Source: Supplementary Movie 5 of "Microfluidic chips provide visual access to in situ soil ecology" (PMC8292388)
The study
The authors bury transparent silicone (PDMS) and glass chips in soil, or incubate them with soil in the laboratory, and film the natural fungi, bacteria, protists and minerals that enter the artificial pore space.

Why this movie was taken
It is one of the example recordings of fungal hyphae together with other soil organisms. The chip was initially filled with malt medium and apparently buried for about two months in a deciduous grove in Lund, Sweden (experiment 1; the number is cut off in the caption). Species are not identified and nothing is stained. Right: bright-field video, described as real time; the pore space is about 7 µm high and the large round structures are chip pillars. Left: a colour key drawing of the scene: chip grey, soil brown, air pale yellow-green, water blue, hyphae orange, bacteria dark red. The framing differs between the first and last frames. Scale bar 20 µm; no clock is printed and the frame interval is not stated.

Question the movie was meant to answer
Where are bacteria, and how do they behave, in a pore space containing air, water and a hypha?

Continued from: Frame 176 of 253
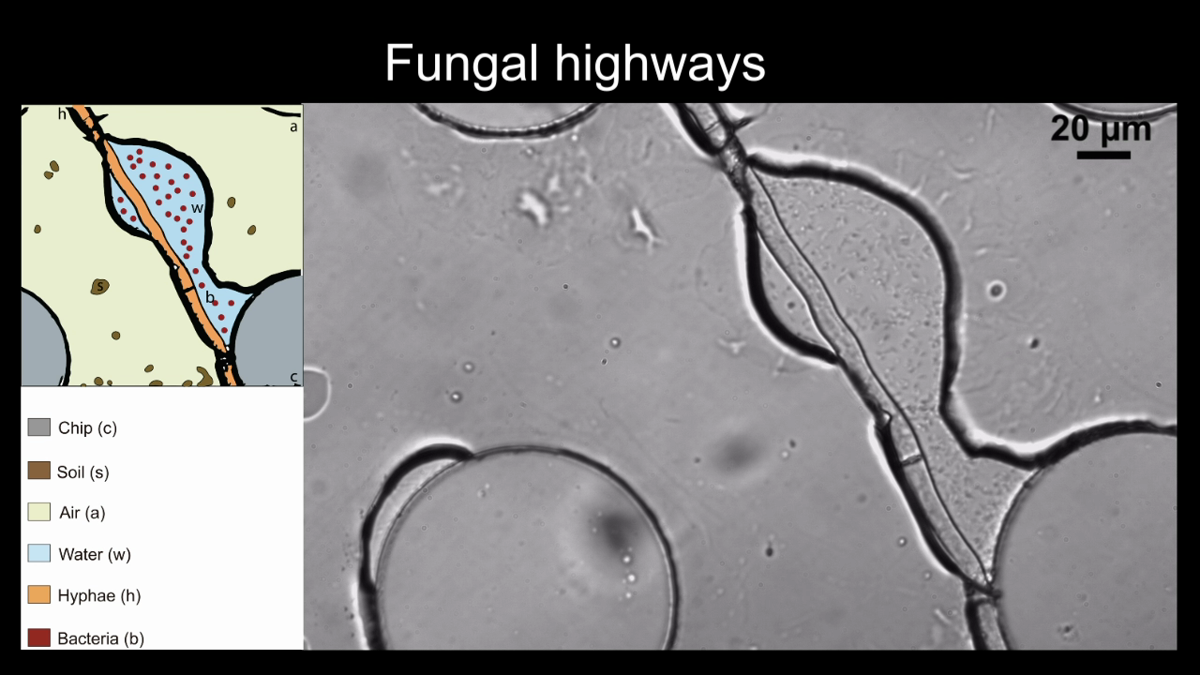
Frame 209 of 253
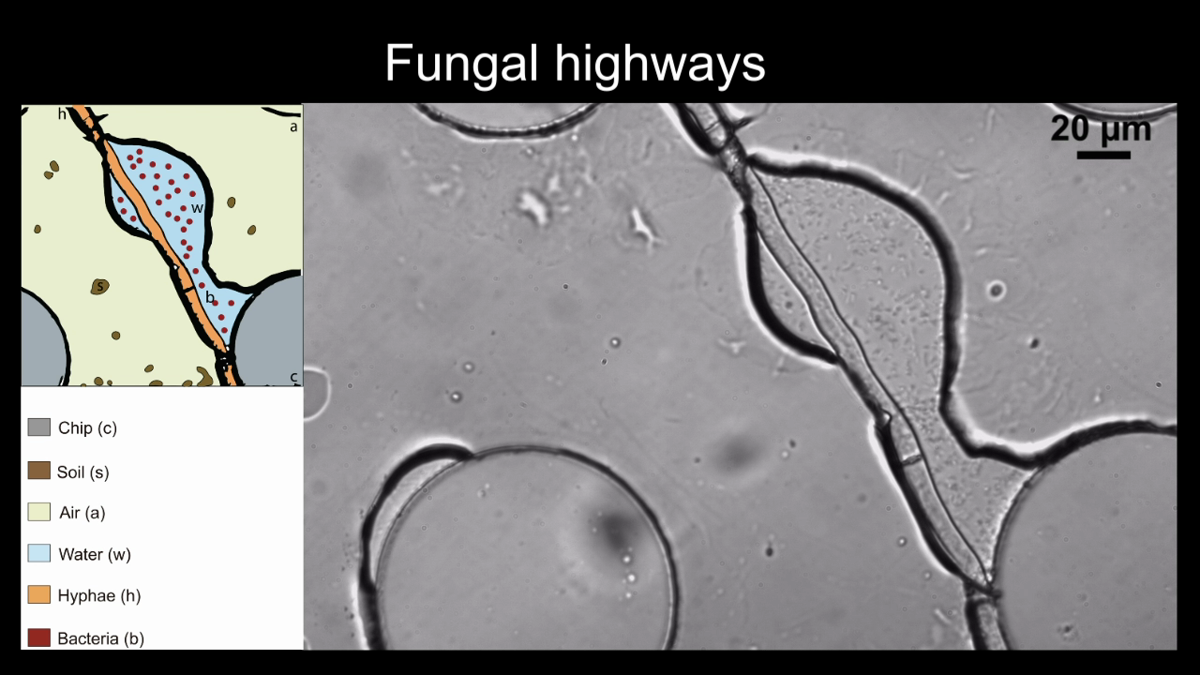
The bacteria stay in the same steady mixing, and no net change in their distribution is visible. The chip does not move, yet the rods form a new pattern in every new image, from the upper neck to the wedge by the pillar, while hyphal walls, septum and menisci stay put. The larger speck in the smaller pocket wanders by about 1 µm in small steps, as a passive particle should, so the much faster rods are most likely swimming, still without traceable paths.

The speckled waist line keeps its place, but the specks around it look denser at some moments and sparser at others. It may therefore be a fixed residue or mark with free rods passing over it, not only attached cells; focus could also contribute.

If the rods are swimming, they still have usable energy, probably from remaining medium or dissolved organic matter, with oxygen from the adjoining air. A clip of seconds is far too short to show whether they are growing. No rod visibly enters either neck.

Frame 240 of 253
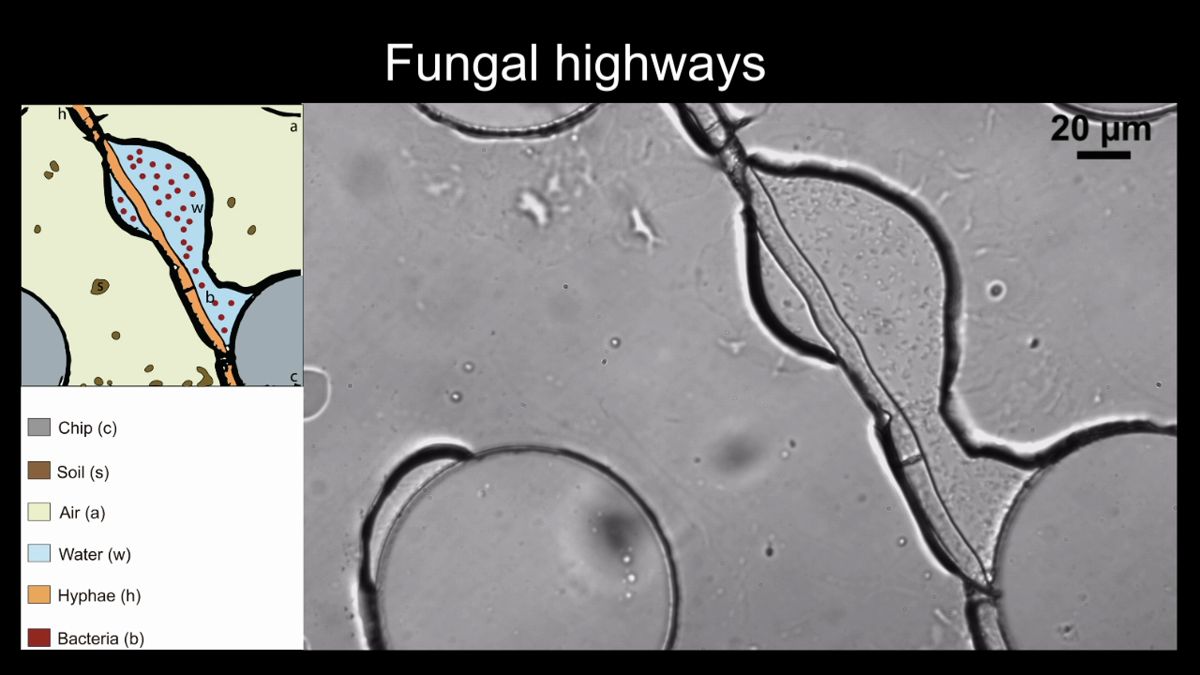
The bacteria are still mixing within the hypha-held pocket, which neither empties nor fills. Hypha, septum and menisci stay in place while the rods form a new pattern in every new image. The larger speck in the smaller pocket makes its widest excursion yet, about 1.5 µm, still in Brownian steps far smaller than the rods' rearrangement, so it is neither attached nor swimming.

The steady population says something about the exits. The large pocket is roughly 115 µm long from upper neck to waist, and at ordinary frame rates the clip lasts eight to ten seconds. Bacteria swimming at tens of micrometres per second should reach the necks repeatedly in that time, especially those already nearby. Yet I see no rod pass and no thinning near either end, so any films there are probably too thin or too discontinuous for easy passage. The dark meniscus edges could still hide a few departures.

The two ends differ. Above the upper neck the hypha's outline stays almost still, while just beyond the lower pinch specks within it flicker as fast as the swimming rods, as they did in earlier views. The waist line and mid-pocket smudge persist, again fitting fixed material. The movie supports wet refuges along a hypha, but does not demonstrate traffic between them.

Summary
A septate hypha about 9 µm wide spans an air-filled pore, and its probably wettable wall and the nearby pillar hold a water pocket by capillarity. The pocket pinches at both ends, where the hypha continues as a narrow, dark-edged strand. Short rods, mostly 1–2 µm long, live in this water as separate cells, densely in the large pocket and wedge and at about half that density in the smaller pocket.

No clock is shown; at ordinary video rates the 253 frames last about eight to ten seconds, but they hold only 78 different images. From frame 1 to 253 the menisci, septa and hyphal walls kept their form apart from whole-scene shifts, so I saw no growth, drainage or bulk flow. The rods lost most of their pattern from each image to the next, about 0.1 s, while a larger free speck in the smaller pocket drifted at a Brownian pace. The rods' distribution stayed steady, and no cell visibly passed either neck. Whether the hypha is alive is unknown.

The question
Largely answered for location and behaviour, not for transport. The bacteria are in hypha-associated water on both sides of the hypha (frames 1–253), with none recognisable in the air space. Fast-changing specks, probably bacteria, also occupy a second water wedge beyond the lower pinch (frames 62–130). Most cells move independently, without flow, shared direction or a dense band at hypha or air edge. Their turnover is far faster than Brownian motion allows, so most of the visible turnover is probably swimming, although single tracks cannot be followed at this image rate. The title "Fungal highways" implies travel along the hypha. The movie shows inhabited water strung along one hypha, but no crossing; the dark menisci could hide films or a few departures.

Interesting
1. The movie contains its own passive control. The roughly 2 µm speck wandered over about 2–3 µm with a diffusion coefficient near 0.2–0.3 µm²/s if played at 30 frames per second, as expected for a bead of that size in water. This supports both the real-time playback and swimming by the rods. High confidence that rods outpace Brownian motion. Test with faster recording to give tracks, and with killed or non-motile cells.

2. The two necks differ. Beyond the lower pinch, specks within the hyphal outline and in the second wedge change as fast as the rods in the pocket; above the upper neck the hypha stays almost still. The specks inside the outline may be bacteria over or inside the hypha, or jostling granules. Moderate confidence that bacteria live beyond the pinch, low on how they arrived. Test with stains for bacteria and hyphal viability, and longer recording of the pinch.

3. A thin crescent, probably water, on a neighbouring pillar touches no visible hypha and shows no motion at all. In another chip, bacteria were mostly absent from patches without a continuous liquid link (PMC13637486). Hyphal links may decide which wet patches are colonised. Low confidence from one crescent; since the chip began full of medium, the inhabited pockets may instead be remnants that trapped their cells as air entered. Test by surveying many patches with and without hyphae, by filming drying and rewetting, and by adding labelled motile and non-motile strains.

